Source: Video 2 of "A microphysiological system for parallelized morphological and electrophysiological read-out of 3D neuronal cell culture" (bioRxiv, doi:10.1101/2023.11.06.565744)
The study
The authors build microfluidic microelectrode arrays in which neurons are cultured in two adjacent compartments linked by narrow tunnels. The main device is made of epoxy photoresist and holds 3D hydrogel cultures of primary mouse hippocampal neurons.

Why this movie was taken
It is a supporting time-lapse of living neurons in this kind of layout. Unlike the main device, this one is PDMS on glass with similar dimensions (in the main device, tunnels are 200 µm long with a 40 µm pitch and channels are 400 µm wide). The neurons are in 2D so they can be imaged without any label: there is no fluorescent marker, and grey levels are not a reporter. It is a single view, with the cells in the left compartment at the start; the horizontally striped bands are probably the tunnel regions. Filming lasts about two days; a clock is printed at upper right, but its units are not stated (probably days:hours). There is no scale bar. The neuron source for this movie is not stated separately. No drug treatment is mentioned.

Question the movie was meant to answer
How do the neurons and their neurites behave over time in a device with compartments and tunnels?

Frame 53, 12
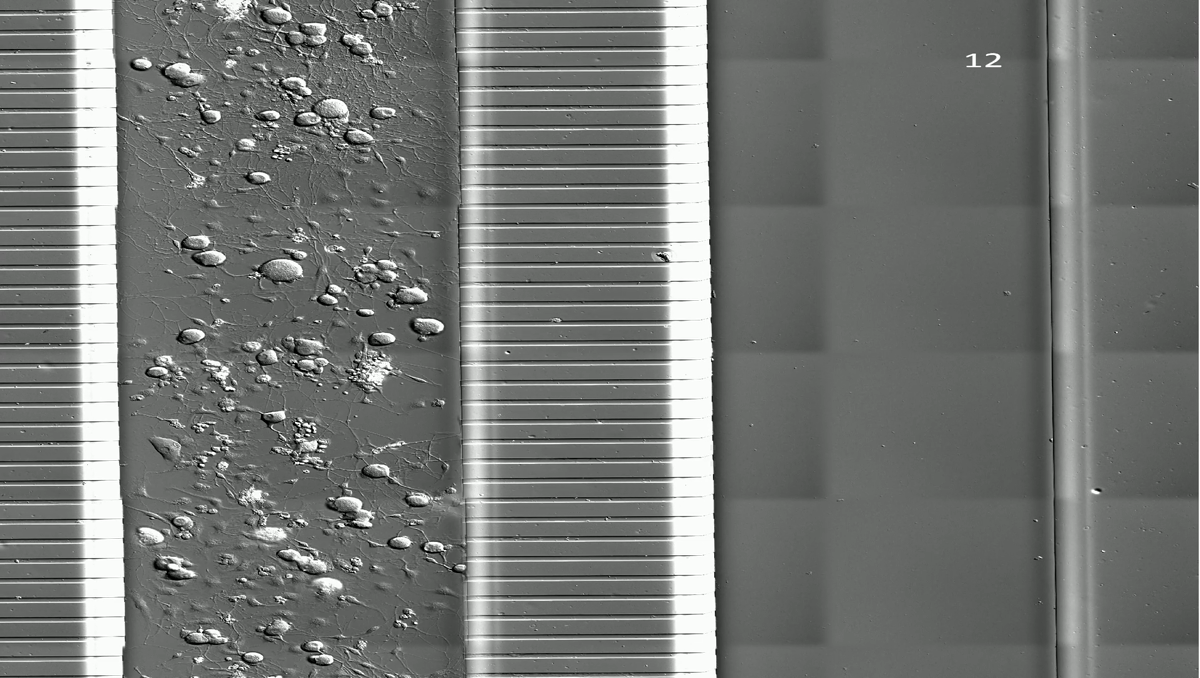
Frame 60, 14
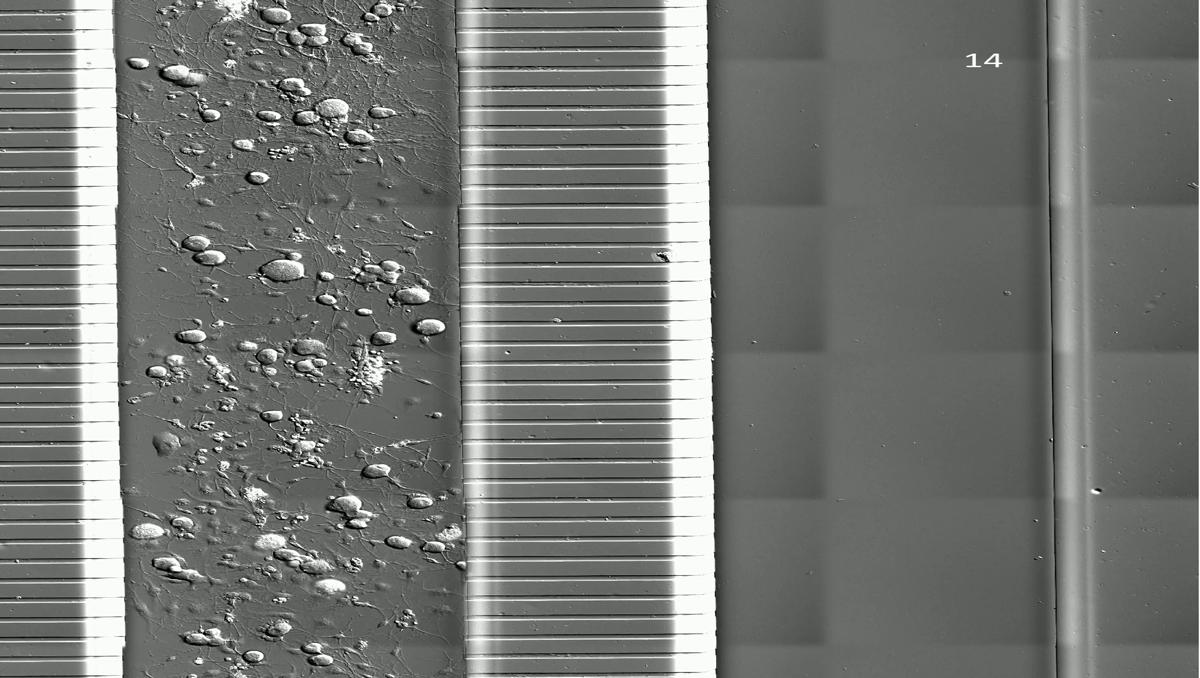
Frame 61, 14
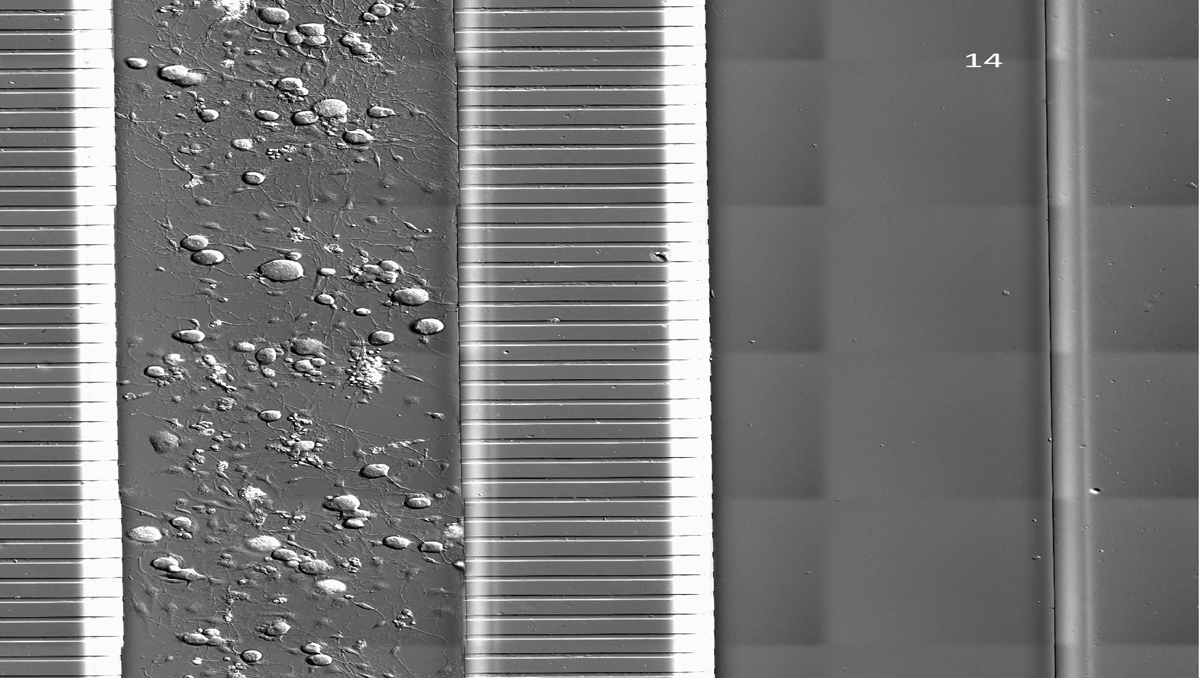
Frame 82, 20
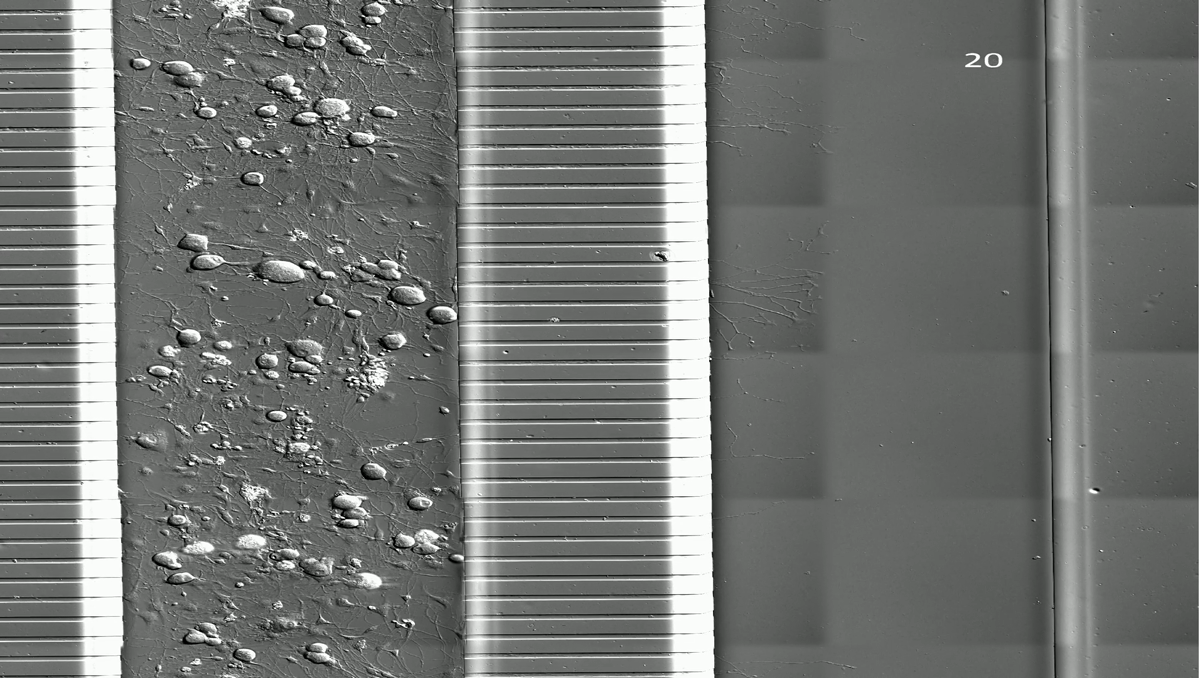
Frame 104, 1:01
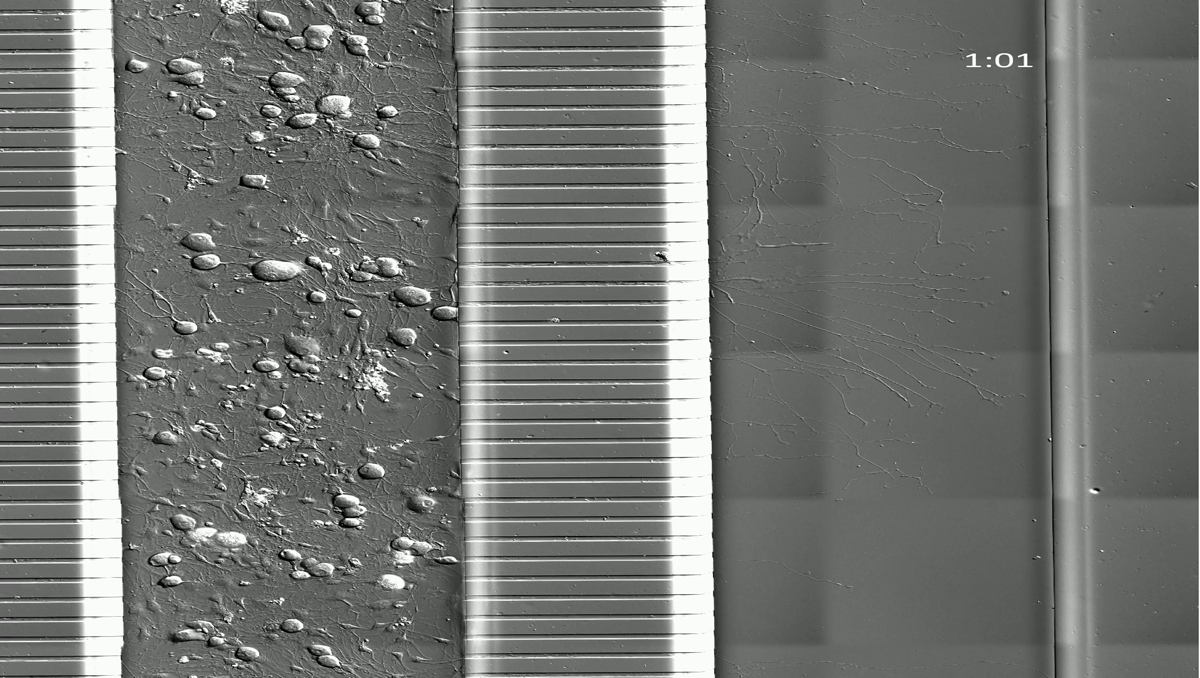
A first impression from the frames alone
Large somata flatten for hours with a visible nucleus, and some round up again. Frames: a flat angular cell draws up into a compact oval by about clock 22. A neuron near the tunnel wall flattens around 21-22 with its nucleus sharp, then is a smooth oval again by about 1:10. Another flat lower soma rounds up by about 1:20. Cells do this at different times beside neighbours that stay round. Inference: the cell body may shift reversibly between cortical contraction and spreading, perhaps set by neurite tension or by glia wrapping or leaving it. Loss of optical edge contrast is therefore an unreliable sign of death here.

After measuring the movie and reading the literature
Some sensory neuron bodies flatten, then round up
In a two-day label-free movie, about one in five of the large sensory neuron bodies we could follow spread into a flatter shape with a visible nucleus and then drew back into a compact body within hours, although no single trigger fits all of them.

Height, viability and cell identity cannot be tested in this movie, and the test I could run of the glial or contact explanation came out mostly against it.

The cells are dorsal root ganglion neurons on glass, imaged by DIC, with time as days:hours. The movie is stretched sideways, so its ovals are really round.

The shape change is there, in a minority. Of 36 large somata tracked from frame 30, 33 could be followed and 6 flattened and became compact again; 3 more spread without returning, and most stayed compact. A numerical relief threshold confirms 3 of the 6; the others rest on outline and a visible nucleus. Cell A is the strongest: round at about 470 µm2, spread to about 1300 µm2 over some 17 h, then drawn in to about 550 µm2 in roughly 2.5 h, by one body with trailing edges. B spreads by about a third and recovers, its nucleus visible while it is flat. The lower cell the first reader noted is weak late in the movie but has a clear earlier round, flat, round episode. Image-wide jumps and focus drift do not explain A or B.

The cause is not shown. Early episodes in cells 10 and 22 end as processes emerge or retract, which fits the ordinary spread stage of newly plated neurons. A neighbour or new contact event accompanies 2 of 7 roundings, A and B. Loss of attached satellite cells fits 1 of 3 readable spreadings; A and cell 10 spread with their clumps still touching. Cortical contraction is a reasonable guess, not a result. For A, flatness did not mean death: it remained compact for about 17 h afterwards, though its later fate at the wall is unclear. I do not extend that beyond the cells followed.

The source paper uses the movie only for neurite outgrowth; Figure S7 is a single still, Figure 5 shows other neurons, and Video 1 is an animation. The nearest paper I opened found that removing an ensheathing glial cell makes zebrafish DRG somata irregular, without recovery by 24 h (PMC6098834). Myosin-driven rounding is known in a neuronal cell line (PMC4179426).

What remains new is modest: counted time courses of reversible flattening, including late episodes. A useful next test is confocal height with a viability dye and glial label, with myosin II inhibition while a cell is flat.

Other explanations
1. Focus or stitching (about 5% for A, B, 31; up to 20% for soft-edged 10 and late D): nearby detail stays sharp and outlines change.
2. Another cell moving in (about 5% for A and B; 15-20% for C, D and 31, which touch other cells): frame-by-frame views follow one body, and the nucleus stays visible in B and 31.
3. Swelling and recovery (about 15%): in A area rises nearly threefold while relief falls, favouring thinning; cells 10 and 22 enlarge without losing relief, which does not. Mass conservation could not be tested.
4. Dying cells (under 10% for A and B): A stays compact for about 17 h (f88-158), then reaches the wall where its fate is unreadable. No death dye. The other cells were not followed for survival as closely.
5. A being a large non-neuronal cell (about 15%): no visible neurite while spread. B and 31 have one large nucleus with nucleolus, typical of sensory neurons.
6. Neurite tension as the sole cause: cell 22 is stretched by processes at f38-50, then rounds as they thin or retract, but the timing differs in A. Not excluded.

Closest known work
Nearest opened: PMC6098834 (passages). Zebrafish DRG in vivo: ablating an ensheathing glial cell makes the soma irregular (circularity 0.769 to 0.567) and smaller, with circularity still depressed at 24 h. Same: DRG soma shape can change and depends on glia. Differs: area falls there, no recovery, and here the count does not support glia as the general cause.
PMC4179426 (opened, passages): cannabinoid-induced myosin II contraction rounds Neuro2A cell bodies, blocked by blebbistatin. Same: cell-body rounding. Differs: drug-induced, cell line, fast.
PMC13538037 (opened, passages): actin branching and actomyosin cycles from the soma of pyramidal neurons before polarization. Same: soma lamellipodia and contraction near neurite formation. Differs: neurite oscillation, not soma area.
PMC3269420 and PMC5148591: abstracts only.
What is left as new: time courses of flattening and re-rounding in a few unlabelled DRG somata, including late episodes, with a count. No direct match in seven searches of the open literature, which omits much older culture work.

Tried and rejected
Satellite-cell loss as the permission to spread: 2 of 3 readable cases against. Contact as the general trigger: 2 of 7. Relief as a sufficient measure: passes 3 of 6 cases and misses 10 and 22. DIC integration for height: too streaked. Frame jumps 61 and 135 as cause: rejected. 'Compact oval' shape: a circle once the stretch is corrected. The late E episode as a clean case: rejected, but its earlier episode is clear.

